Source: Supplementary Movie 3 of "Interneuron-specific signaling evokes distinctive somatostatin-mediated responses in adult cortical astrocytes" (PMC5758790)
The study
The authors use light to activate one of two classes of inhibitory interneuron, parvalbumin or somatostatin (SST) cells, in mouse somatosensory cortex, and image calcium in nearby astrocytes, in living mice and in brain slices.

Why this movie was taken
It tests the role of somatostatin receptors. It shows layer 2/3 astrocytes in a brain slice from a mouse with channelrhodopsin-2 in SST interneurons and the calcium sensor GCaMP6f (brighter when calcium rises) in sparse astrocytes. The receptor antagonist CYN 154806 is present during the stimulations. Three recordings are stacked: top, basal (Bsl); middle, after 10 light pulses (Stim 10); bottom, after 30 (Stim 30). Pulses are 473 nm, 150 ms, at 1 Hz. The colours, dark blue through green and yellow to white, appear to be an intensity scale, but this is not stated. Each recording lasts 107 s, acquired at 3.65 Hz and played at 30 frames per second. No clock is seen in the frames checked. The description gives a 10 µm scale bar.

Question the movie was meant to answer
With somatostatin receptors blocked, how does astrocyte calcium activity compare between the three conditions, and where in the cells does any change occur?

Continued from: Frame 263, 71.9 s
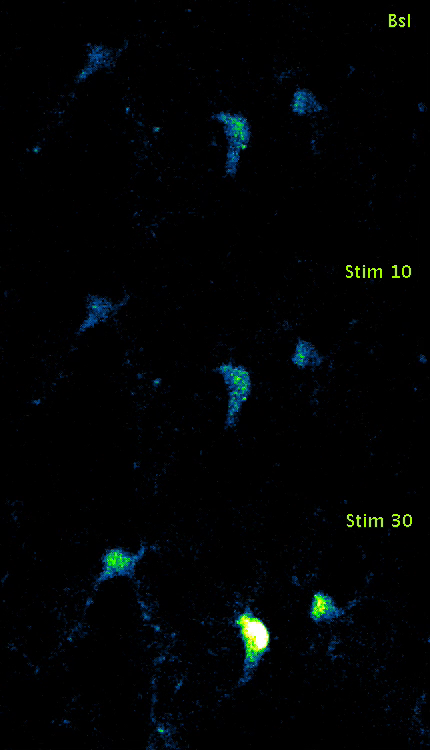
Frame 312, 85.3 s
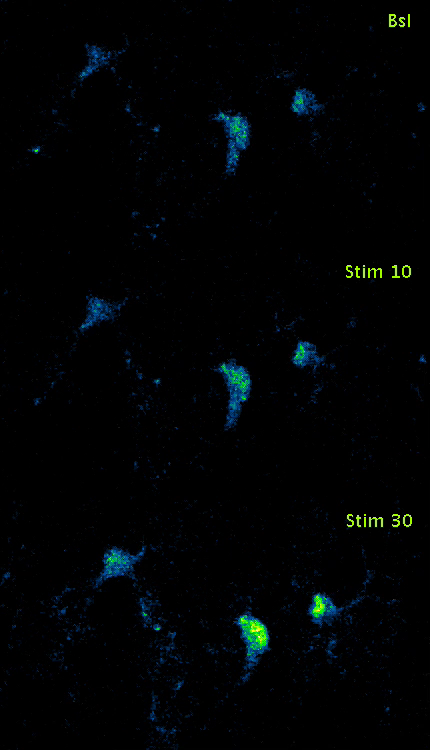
The second astrocyte in the 30-pulse recording fires a third, weaker somatic rise while its neighbours wind down. Its soma brightens well above its trough and peaks at about 75 s, with only scattered points near the top of the scale, then subsides. Its curled lower process lights as the soma rises and stays lit until about 81 s, and later its upper branch lights faintly without re-exciting the soma, again separating branch activity from somatic release.

The crescent-shaped cell finally empties its body: its saturated core, present since its first rise, shrinks steadily and is almost gone by about 83 s, though calcium stays well above this cell's level in the other two recordings. Its tail does not relight, so the usual lead-in to another rise is missing. The first astrocyte's soma settles by about 76 to 78 s at a low plateau, still about twice its level in the other recordings, while small spots persist along its long process. Falling IP3 or depleted stores would leave such local events but few cell-wide transients.

With 10 pulses, specks in the first cell's lower process thicken at about 77 to 80.5 s. In the basal recording, a spot at the far end of the same process brightens several-fold at about 79 to 83 s. Neither recruits a soma, so such local events do not require the pulses.

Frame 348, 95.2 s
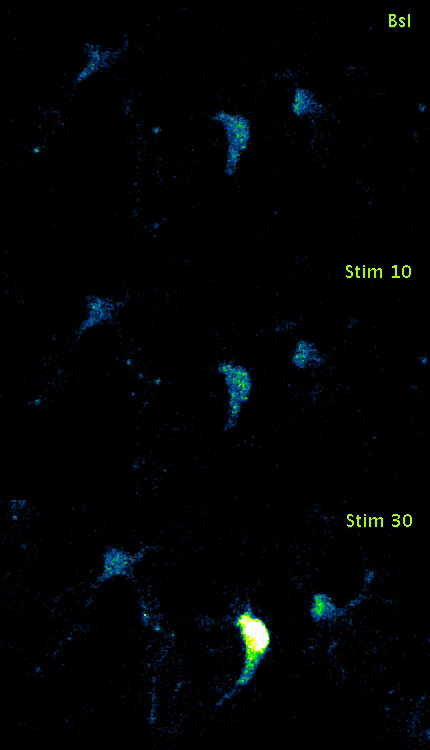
The crescent-shaped astrocyte in the 30-pulse recording fires a fifth calcium surge, so possible store depletion did not end this cell's cycling. Its body begins to brighten by about 88.6 s, climbs steeply to 91.9 s, and most of it is at the top of the scale by 93.6 to 95.2 s. The tail follows 2 to 3 s behind the body, and the thin process beyond it lights outward, becoming distinct by 95.2 s. This body-to-tail order matches the first rise, so tail activity is not a required trigger. The long decline beforehand, nearly 20 s, probably let stores refill and IP3 receptors recover.

The second astrocyte's upper branch strengthens, especially distally, by 90.3 to 91.9 s, while its soma reaches a low near 90 s and then rises only marginally to about 94 s, another branch event with almost no somatic recruitment. The first astrocyte's soma drifts down toward basal. The crescent-shaped cell's rise therefore needs no concurrent somatic surge next door. Processes elsewhere are not quiet, however: the distant patch relights from about 88 s, nearly together with the second cell's upper branch, which leaves room for a shared input.

Basal and 10-pulse cells stay flat.

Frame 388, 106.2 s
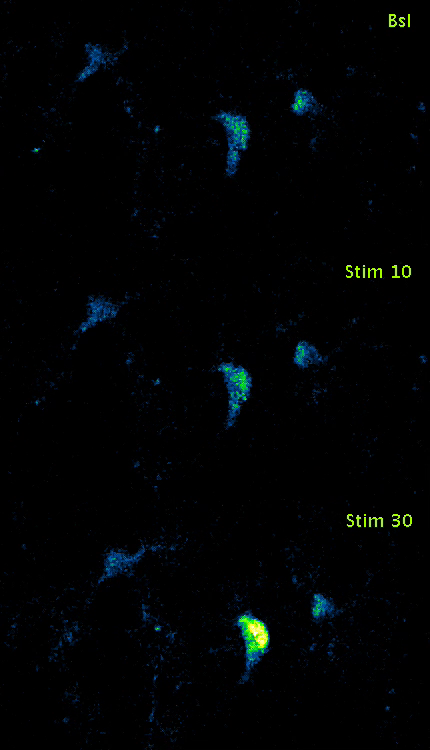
The crescent-shaped astrocyte in the 30-pulse recording completes its fifth surge as one discrete cycle. Its body peaks near 97.5 s and holds close to that until about 100.7 s, while faint strands appear at the upper tip and the process beyond the tail fades. The core then shrinks and its saturation is almost gone by 106.2 s, periphery first again. Unlike the earlier surges, no new release interrupts this clearance.

The second astrocyte's upper branch fades by about 98.8 s and its soma sinks close to basal. Fine processes around the first astrocyte's upper branch and lower-left branch both relight by about 104 to 106 s, a past lead-in, but its soma has not responded by 106.2 s.

Basal and 10-pulse somata stay flat, with only sparse process specks. Repeated soma and process transients thus occur only with 30 pulses despite the block. If evoked and the block is complete, they do not need somatostatin receptors; GABA, probably through GABA-B receptors, is a candidate. This single field cannot exclude spontaneous cycling.

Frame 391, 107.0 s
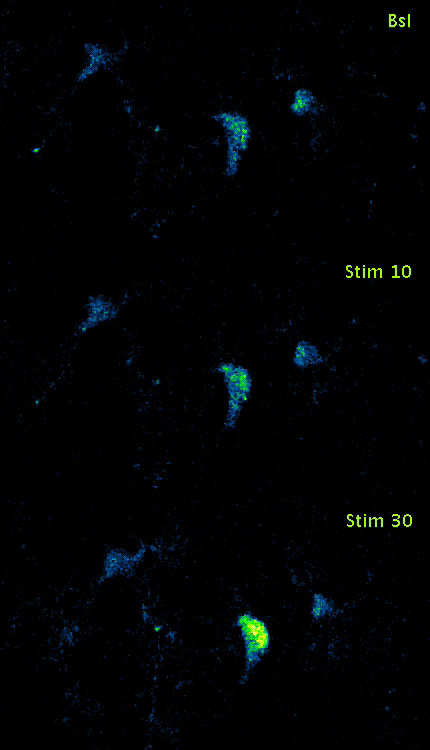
The crescent-shaped astrocyte in the 30-pulse recording is still clearing its fifth calcium surge when the recording ends. The brightest part of its body shrinks a little further over this last 0.8 s, while its tail stays low. This steady decline fits SERCA and plasma-membrane extrusion outpacing release, but the cell ends well above its level in the other two recordings, so its recovery is incomplete.

The other two somata stay near basal. The fine processes around the first astrocyte's upper and lower-left branches do not strengthen, so their late relighting recruits no soma within the recording. The small spot beside its long process persists, but a similar spot is present in the basal recording, so it need not reflect a response to the pulses.

Basal and 10-pulse cells do not visibly change, so the contrast between conditions holds to the end: large soma and process transients occur only in the 30-pulse recording, despite the receptor antagonist.

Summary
Astrocytes release stored calcium, usually through IP3 receptors, and pumps then clear it. Here SST interneurons are driven by light while CYN 154806 blocks somatostatin receptors. In the basal and 10-pulse recordings, all three somata stay near rest for 107 s, apart from brief local events in processes.

In the 30-pulse recording, two astrocytes already have raised calcium at 0 s, and the crescent-shaped cell joins from about 14 s, so all three are raised by 17.0 s. Each soma then cycles on its own schedule. The first cell peaks at about 3, 10.5 and 25 s, with a weaker plateau from 48 to 59 s. The second is declining at 0 s, then peaks near 19 and 39 s and more weakly at 75 s. The crescent-shaped cell peaks near 21, 28, 43, 65 and 97 s. Release sometimes starts in processes and recruits the soma, and sometimes spreads outward from it. Across the field, lit process area builds from about 5 s, is greatest from 20 to 42 s and falls close to its lowest by 87 s, with a small recovery near 95 s. By 107.0 s two somata are near basal and the crescent-shaped cell is still recovering.

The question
With somatostatin receptors blocked, calcium activity is low and similar in the basal and 10-pulse recordings but strong and repeated after 30 pulses. The change occurs in the somata, proximal branches and fine processes of all three astrocytes; 17.0, 27.2 and 41.7 s show it best. After 10 pulses, small process clusters light near 14, 20, 28 and 78.5 s. The basal recording has comparable events near 5 and 80 s, so this field shows no clear 10-pulse response.

The movie answers the comparison clearly for this field, but the receptors' role only partly. There is no unblocked slice recording here. Supplementary Movie 2, without the antagonist, shows brighter processes after 10 pulses than at rest, but it was made in vivo, so the difference cannot be assigned to the receptors. In visual cortex slices, the same antagonist removed the significant response in proximal processes while leaving more active microdomains (PMC9102536); the strong somatic and proximal activity here shows that such responses can occur under the block. The slow build-up and decline fit a response to the pulses, but activity already present at 0.0 s leaves spontaneous cycling or an unseen onset possible.

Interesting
1. The same astrocyte appears to carry release in either direction. The crescent-shaped cell's first and fifth rises run from body to tail, while activity beyond the tail precedes its second, third and fourth. Near 30 to 37 s, release in the second cell runs from the tip of its upper branch through the soma into the lower process. Several initiation sites may compete. I am fairly sure of the order, since most leads are 1 to 4 s, though out-of-focus branches are hidden and the recording looks smoothed over about 2 s; fast volumetric imaging with local IP3 uncaging would test it.

2. Branch activity sometimes fails to recruit the soma. The second cell's upper branch precedes its somatic rise near 33 s, but only a late, weak rise follows the activity at 58 to 68 s, and almost none that at 88 to 95 s; the first cell's upper branch lights at 64 to 68 s with no somatic rise. In hippocampal astrocytes in living mice, some process events likewise die out before the soma, more often after recent high calcium (PMC11089000). The mismatch is clear, its cause uncertain; imaging endoplasmic reticulum calcium alongside cytosolic calcium would test store depletion.

3. Somata desynchronise while some distant processes light together. A patch at the field's edge brightens near 22, 38, 61 and 91 s, and its time course correlates with the second cell's upper branch across the field (r about 0.7). The last three peaks coincide with activity in that branch or beyond the crescent-shaped cell's tail. A shared input may reach many processes while each soma sets its own threshold. Confidence is low from one field; blocking gap junctions, ATP receptors or GABA-B receptors across many fields would help.

